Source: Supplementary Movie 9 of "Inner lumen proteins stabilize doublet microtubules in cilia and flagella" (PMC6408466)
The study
The authors use mutants of the green alga Chlamydomonas to ask what three flagellar proteins, FAP45, FAP52 and FAP20, do in the flagellum. Each flagellum is built around nine doublet microtubules, each made of an A-tubule and an attached B-tubule. FAP20 was already known as a component of the inner junction, one of the two places where the tubules join. They study flagellar structure and cell motility.

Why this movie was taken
To compare the motility of live cells lacking FAP20 alone with cells also lacking FAP45, FAP52 or both. Four labelled panels: fap20 (top left), fap20fap45 (top right), fap20fap52 (bottom left), fap20fap45fap52 (bottom right). There is no wild-type panel. Cells are in TAP, the ordinary culture medium. No fluorescent marker is described; cells appear bright on a dark background, and the paper's motility assay used a dark-field microscope. The file has 453 frames; frame interval, playback speed and scale are not given for this movie.

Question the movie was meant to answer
How do cells of each genotype move, and does losing FAP45, FAP52 or both change the motility of cells lacking FAP20?

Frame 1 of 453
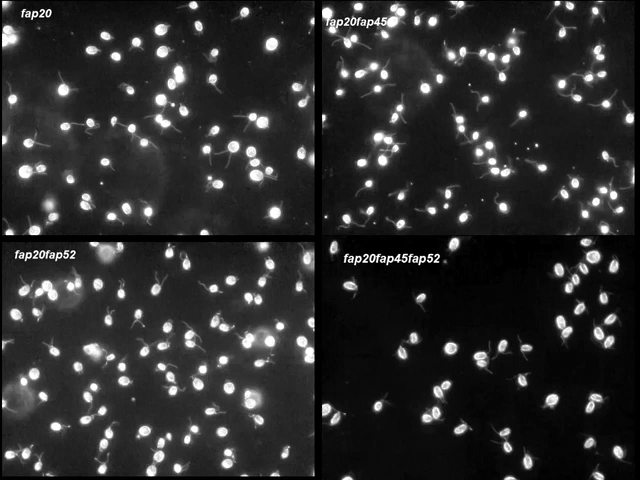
Each Chlamydomonas cell in these four mutant populations is a single-celled swimmer that normally pulls itself forward with two flagella at its front end, using a breaststroke at roughly 50 to 60 beats per second. Inside each flagellum, dynein motors anchored on one doublet's A-tubule walk along the neighbouring doublet's B-tubule, and the axoneme's links turn that sliding into bending. The B-tubule must therefore bear load while staying joined to its A-tubule. FAP20 helps close the inner junction, and earlier work found that cells lacking it still beat but swim poorly. FAP45 and FAP52 probably reinforce the same doublet from inside the B-tubule, so the experiment asks whether removing them makes the fap20 defect worse.

All four strains still build flagella: thin processes, straight, curved or wavy, extend from many cell bodies, so none of these losses abolishes assembly. They are easiest to see in fap20fap45 and fainter in the triple mutant, though brightness and focus differ between panels. Many flagella are sharp enough to trace, which may mean slow or paused beating, since a full-speed beat would tend to blur, but exposure time is unknown. One frame cannot show swimming, so displacement in later frames must decide, with fap20 as the reference.

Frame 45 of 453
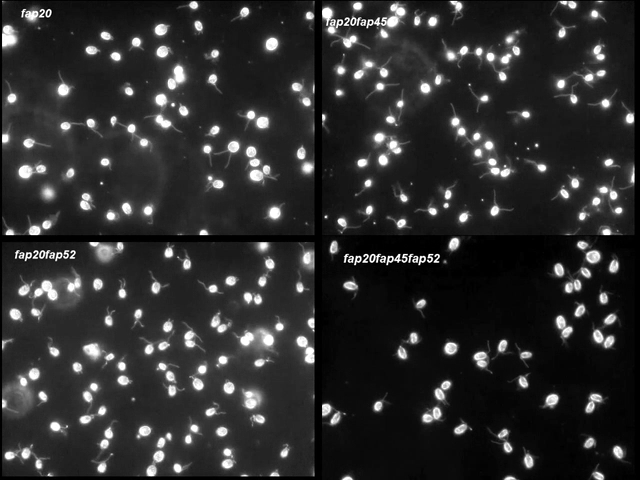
Cells of all four genotypes stay almost in place, shifting by a body length or less, but their motors are not equally quiet. Some fap20 and many fap20fap45 cells rock from one frame to the next as their flagella bend, about 8 of 52 and 22 of 65 trackable bodies. This rapid rocking needs active axonemal dyneins, so these axonemes still convert sliding into bending without FAP20, with or without FAP45. In fap20fap45, one cell near the bottom of the panel opens a curled flagellum into two long, spread ones as its body shifts. Hardly any fap20fap52 or triple-mutant body rocks this way. Most are still, and a few triple-mutant cells creep steadily by up to half a body length, which is transport without visible beating.

Losing FAP52 may therefore weaken the residual beat, though one field per strain and unknown sampling rates leave this tentative. Chlamydomonas flagella can also stick to glass, which would hold cells still whatever their beat, so the lack of travel alone does not measure the motors.

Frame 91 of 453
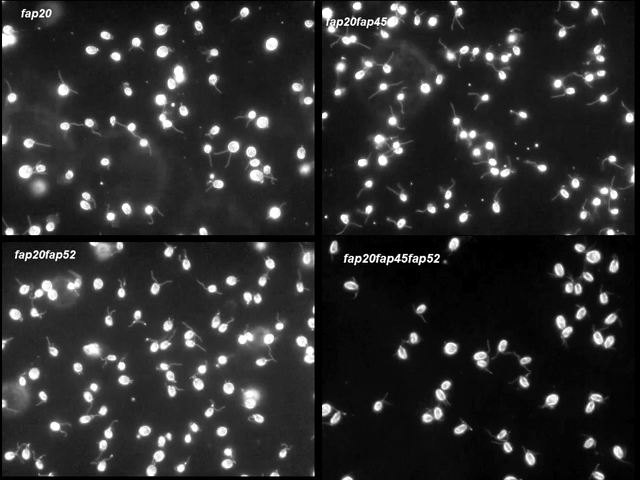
The fap20 and fap20fap45 flagella continue to bend without producing swimming, whereas fap20fap52 and triple-mutant bodies scarcely rock. Nearly every cell keeps its place among its neighbours, so any force produced still yields little net travel. In fap20fap45, the cell that had spread two long flagella now shows one prominent flagellum pointing away from its body, and about 19 of 65 bodies rock between frames. In fap20 it is about 7 of 52, and a cell near the bottom re-curves its flagellum with its body almost stationary. Because nearby cells stay put, general fluid flow is an unlikely cause, and poorly coordinated dynein activity probably is. Only about 4 of 76 fap20fap52 bodies and none of 46 in the triple mutant rock as much, although a few cells creep by up to half a body length.

Body rocking does not depend on how clearly the flagella show, so the clearer flagella of fap20fap45 do not explain this difference. An out-of-focus fap20 body, apparently at another depth, creeps about a body length, which could be drift or weak propulsion. Adhesion remains possible.

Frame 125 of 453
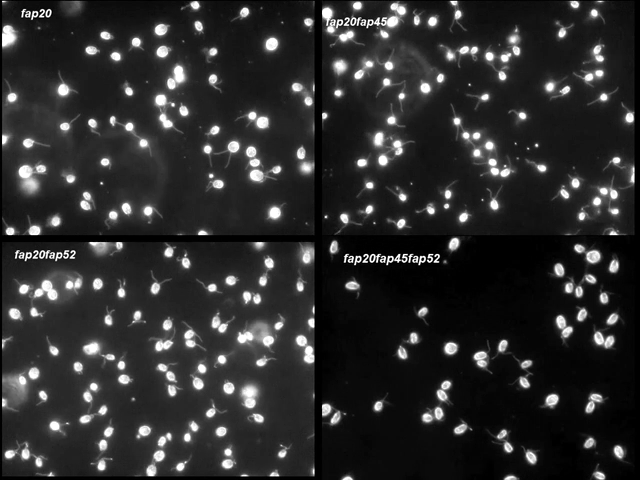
Flagella keep re-bending without carrying the cells away, so the dyneins remain active but their work is poorly converted into propulsion. In fap20fap45, the cell followed earlier again holds two flagella apart in a V after showing mainly one at the previous frame. This reversibility argues against a single collapse. In fap20, a cell near the bottom keeps reshaping its curved flagellum while its body barely moves, and other cells swing round within a few frames as their flagella beat, so some of this bending is quick rather than slow.

Two fap20fap45 bodies blur while their neighbours stay sharp, so they have probably tilted or moved out of the focal plane. The out-of-focus fap20 body has crept on by roughly a body length past stationary neighbours. Adhesion to the glass therefore probably does not hold every cell, though it may hold many.

About 8 of 52 fap20 bodies and 25 of 65 in fap20fap45 rock between frames, against 1 of 76 in fap20fap52 and 1 of 46 in the triple mutant. Most fap20 cells are also nearly stationary, so the contrast lies in a beating minority that the FAP52-less strains seem to lack.

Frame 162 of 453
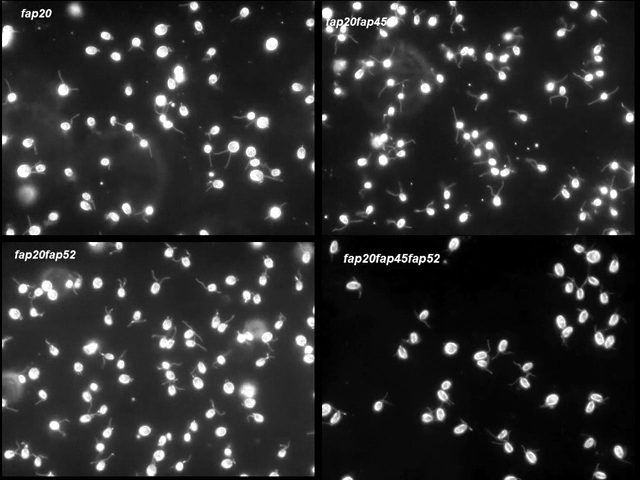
The flagellar motors still drive large shape changes that do not become swimming, and fap20 alone now shows this clearly. A fap20 cell near the bottom swings a flagellum from one side of its body to the other within roughly 15 frames, keeps it extended there for a while, then lowers it, with its body almost fixed. The intervening frames show one continuous swing and hold, which suggests that dyneins can bend the axoneme but do not switch smoothly between opposing doublets.

In fap20fap45, one cell turns and spreads two flagella where one had been prominent. The cell followed earlier keeps both flagella up in a V, one hooked at its tip, while its body advances about half a body length toward them. In fap20fap52, a few cells shift or turn by half a body length at most, and most triple-mutant bodies hardly move. About 9 of 52 fap20 and 21 of 65 fap20fap45 bodies rock between frames, but at most one in either strain lacking FAP52. The out-of-focus fap20 body still creeps, and a second enters at the edge, so drift or weak swimming above the surface remains possible.

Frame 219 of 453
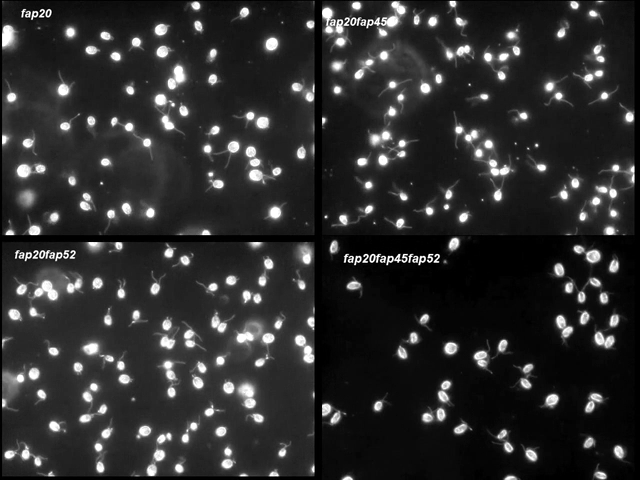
Flagellar bending continues without producing swimming. In fap20fap45, the cell followed earlier holds its V throughout, re-curving the two flagella while its body moves about half a body length toward them. Moving toward flagella that stay spread could reflect weak beating, or the flagella pulling along the glass. Another cell re-curves its spread pair. Elsewhere in this strain about 22 of 65 bodies rock from frame to frame, so fast dynein-driven bending goes on beside these held postures.

In fap20, the blurred body that had entered at the edge advances about two body lengths and comes into focus. It has changed depth, so sinking toward the focal plane, with or without weak propulsion, is likely. Another fap20 cell rocks and shifts by about a body length while most of its neighbours stay put. Cells of fap20fap52 make small shifts and slow flagellar adjustments, and most triple-mutant bodies hardly move. None in either strain rocks like the active 7 of 52 fap20 cells. This fits a weaker residual beat when FAP52 is also missing, but adhesion and the small field prevent certainty.

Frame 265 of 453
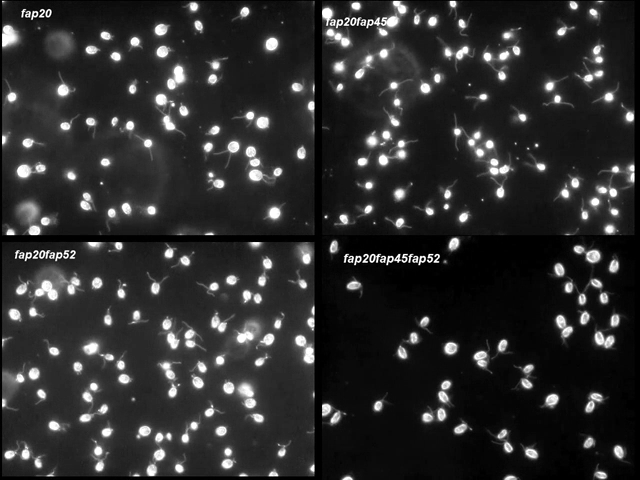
The cells still produce weak, intermittent movement rather than sustained swimming, even in fap20 alone. One fap20 cell with beating flagella slides about a body length toward a stationary neighbour early in the interval, then stops beside it with its flagella extended. This resembles a brief bout of propulsion followed by arrest, although contact or surface attachment could also stop it. Another fap20 cell shifts slightly sideways and becomes a broad defocused disc. Its steady departure from the focal plane shows that it is free of the surface, but not whether it swims, sinks or drifts.

In fap20fap45, flagella re-bend as one cell advances about a body length. Another loses its pair of visible flagella as its body blurs and stays blurred, probably because it has tilted or changed depth. Axonemes lacking FAP20 and FAP45 therefore still generate some force.

Most fap20fap52 cells shift only slightly, one by about half a body length, and triple-mutant bodies remain almost fixed. About 9 of 52 fap20 and 20 of 65 fap20fap45 bodies rock, against 2 of 76 in fap20fap52 and none of 46 in the triple mutant. Because some fap20 cells do beat, there is room to detect a further loss here, though adhesion could contribute.

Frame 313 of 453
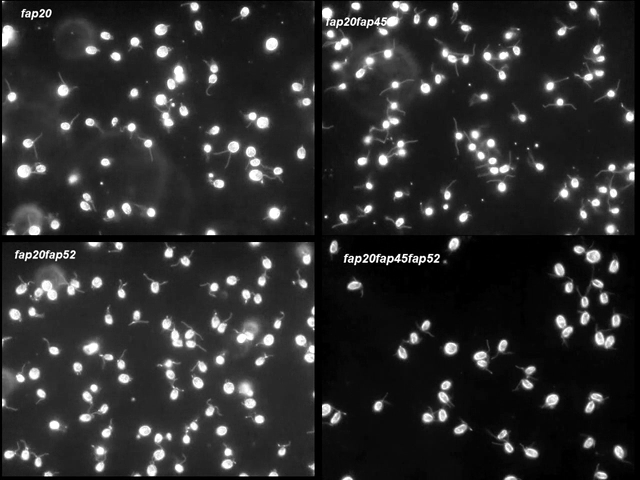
The flagella keep producing brief, weak propulsion that soon stalls. In fap20fap45, one cell first stays put, then creeps about a body length and ends against a neighbour, while most cells around it hold position. A local, intermittent pull explains this better than general flow, though contact may have stopped it. The cell that had blurred earlier sharpens and shows its flagellum again, so it had only tilted or changed depth. The cell with the V now splays its two flagella almost flat against the central cluster and stops advancing.

In fap20, one cell near the bottom shifts about a body length and another, until now rocking in place, blurs, so some of these cells are not firmly held either. The large defocused fap20 body grows wider and fainter, moving farther from focus.

Cells of fap20fap52 make small adjustments of half a body length at most, and triple-mutant bodies shift by a fraction of one. About 11 of 52 fap20 and 19 of 65 fap20fap45 bodies rock between frames, but only 1 of 76 and none of 46 in these two strains. Their quietness therefore concerns beating more than displacement, and adhesion may share in it.

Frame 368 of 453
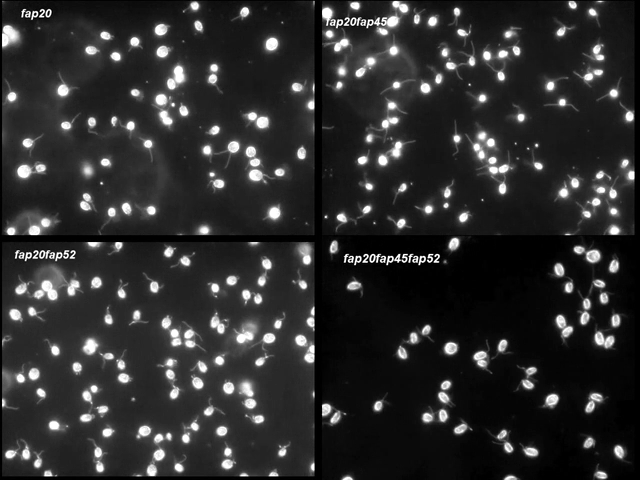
The axonemes still bend without producing sustained swimming, and some flagella hold one posture throughout. In fap20fap45, a cell beside the central cluster keeps two flagella in nearly opposite directions, one of them bending near its tip, while its body barely shifts. Two opposed flagella give little net thrust by beating, and this is the posture in which Chlamydomonas is known to glide with its flagella on a surface [PMC3679542], so holding it need not mean failed dynein switching. The cell splayed against the cluster draws its flagella back into a V without moving away. A cluster neighbour blurs and then sharpens somewhat, so it probably tilts or lifts, and another cell turns and re-curves its flagellum.

In fap20, the blurred cell that had been rocking in place moves by one to two body lengths past fixed neighbours. It has probably come off the surface, and drift or weak propulsion now carries it. Another fap20 cell shifts about a body length.

Cells of fap20fap52 and the triple mutant move only fractions of a body length. About 10 of 52 fap20 and 18 of 65 fap20fap45 bodies rock, against 2 of 76 and none of 46 here.

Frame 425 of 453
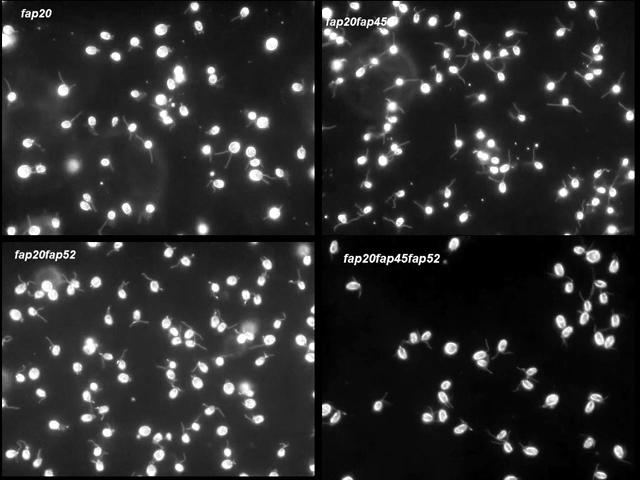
The axonemes still re-bend without sustained swimming, while one held posture travels intact. The fap20fap45 cell with two opposed flagella keeps both, and its body moves about half a body length along the line of the flagella. Travel along a nearly straight, opposed pair resembles known surface gliding, in which intraflagellar-transport dynein pulls on flagellar membrane proteins stuck to the surface [PMC3679542], more than a beat. Other fap20fap45 cells turn, re-spread their flagella or close up on neighbours, and about 23 of 65 bodies rock.

In fap20, one cell holds a flagellum out toward its neighbour, then curls it down late in the interval as its body stays put, and a third of the way up the panel another folds and re-extends its flagella. A further cell creeps about a body length. The blurred body reverses, moving back by more than a body length while defocusing further, so it is still changing depth, and one steady current does not explain its path.

In the triple mutant, one cell creeps nearly half a body length toward a neighbour. Only about 1 of 76 fap20fap52 bodies and 1 of 46 here rock, against 10 of 52 in fap20, which fits a weaker beat without FAP52 but not less creeping.

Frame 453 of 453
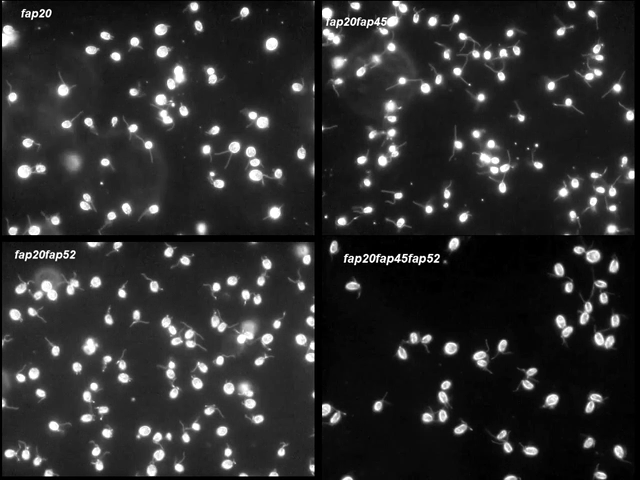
The axonemes go on bending with almost no travel to the end, so dynein force still fails to become swimming. In fap20fap45, a cell low in the panel gradually uncurls its drooping flagellum and extends it sideways while its body moves less than a body length. The cell that has long held an upright flagellum keeps it, and a few others creep by up to about a body length. In fap20, one cell moves about half a body length as its flagellum straightens behind it. The defocused body barely advances, so its earlier movement has slowed, which neither drift nor weak propulsion readily excludes. Cells of fap20fap52 make small shifts, and the triple mutant hardly changes apart from one cell that creeps up to a neighbour.

Across the movie, no genotype swims, yet a minority of fap20 cells and about a third of fap20fap45 cells rock as their flagella beat, whereas almost no fap20fap52 or triple-mutant cell does. This is consistent with FAP52 supporting the doublet alongside FAP20, and it gives no sign that losing FAP45 alone weakens the beat. Single fields, adhesion and possible differences in sampling between panels keep the conclusion tentative.

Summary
In Chlamydomonas, dyneins slide neighbouring doublets along one another and the axoneme converts that sliding into bending. FAP20 helps close the B-tubule at its inner junction, and FAP45 and FAP52 lie inside the B-tubule nearby. Earlier work reports that fap20 cells move poorly and that their axonemes often splay, and that losing FAP52 or FAP45 as well as FAP20 severely damages the B-tubule [PMC6994238]. All four mutants keep flagella from frame 1, so assembly survives, but none swims in a sustained way.

Two kinds of movement persist. The first is beating in place: about 8 of 52 trackable fap20 cells and 22 of 65 fap20fap45 cells rock from frame to frame as their flagella bend. A fap20 cell swings a flagellum across its body and holds it there between 125 and 162. The second is slow creeping. Some fap20fap45, fap20fap52 and triple-mutant cells creep two to more than three body lengths over the movie, while most of their neighbours stay fixed. One fap20fap45 cell spreads its flagella by 45, shows one at 91, then keeps a V from 125 to 219 as its body moves toward them. Real time is unknown.

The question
Partly. Most cells of every strain remain near their starting places, so net travel does not separate the strains. Beating does. Over the whole movie no body among 76 in fap20fap52 or 46 in the triple mutant rocks as strongly as the active fap20 and fap20fap45 cells. This suggests that losing FAP52 weakens the residual beat of fap20, whereas losing FAP45 alone does not visibly do so. The fap20fap52 panel would have to be sampled about five times more finely than fap20 to explain the gap. Body rocking does not depend on how clearly the flagella show. Adhesion, one field per strain and unknown frame rates still limit the claim. There is no wild type here. In Supplementary Movie 1, which has wild type and fap45, fap52 and fap45fap52 cells that keep FAP20, many cells of every strain trace paths of many body lengths within 30 frames. Loss of FAP20 is therefore probably what stops the swimming here.

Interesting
First, several fap20fap45 cells hold two flagella nearly opposite and move about two body lengths, largely along the flagellar line, with the posture intact. This resembles surface gliding, which is driven by intraflagellar transport rather than beating [PMC3679542], so creeping may not report axonemal dynein. Confidence is moderate; blocking transport, or imaging away from glass, would test it.

Second, several creeping triple-mutant cells move in roughly the same direction while others stay fixed, and some slow down as they come up beside neighbours. Drift of loosely attached cells, gliding or contact between flagella could each do this. The displacement is clear, its cause is not. Tracking beads and deflagellated cells alongside would separate these.

Third, rocking is commoner in fap20fap45 than in fap20, although both lack FAP20. Looser attachment to the glass could explain this as well as a stronger beat. High-speed imaging of free cells, at one frame rate for all strains, would distinguish them and test the apparent effect of FAP52.

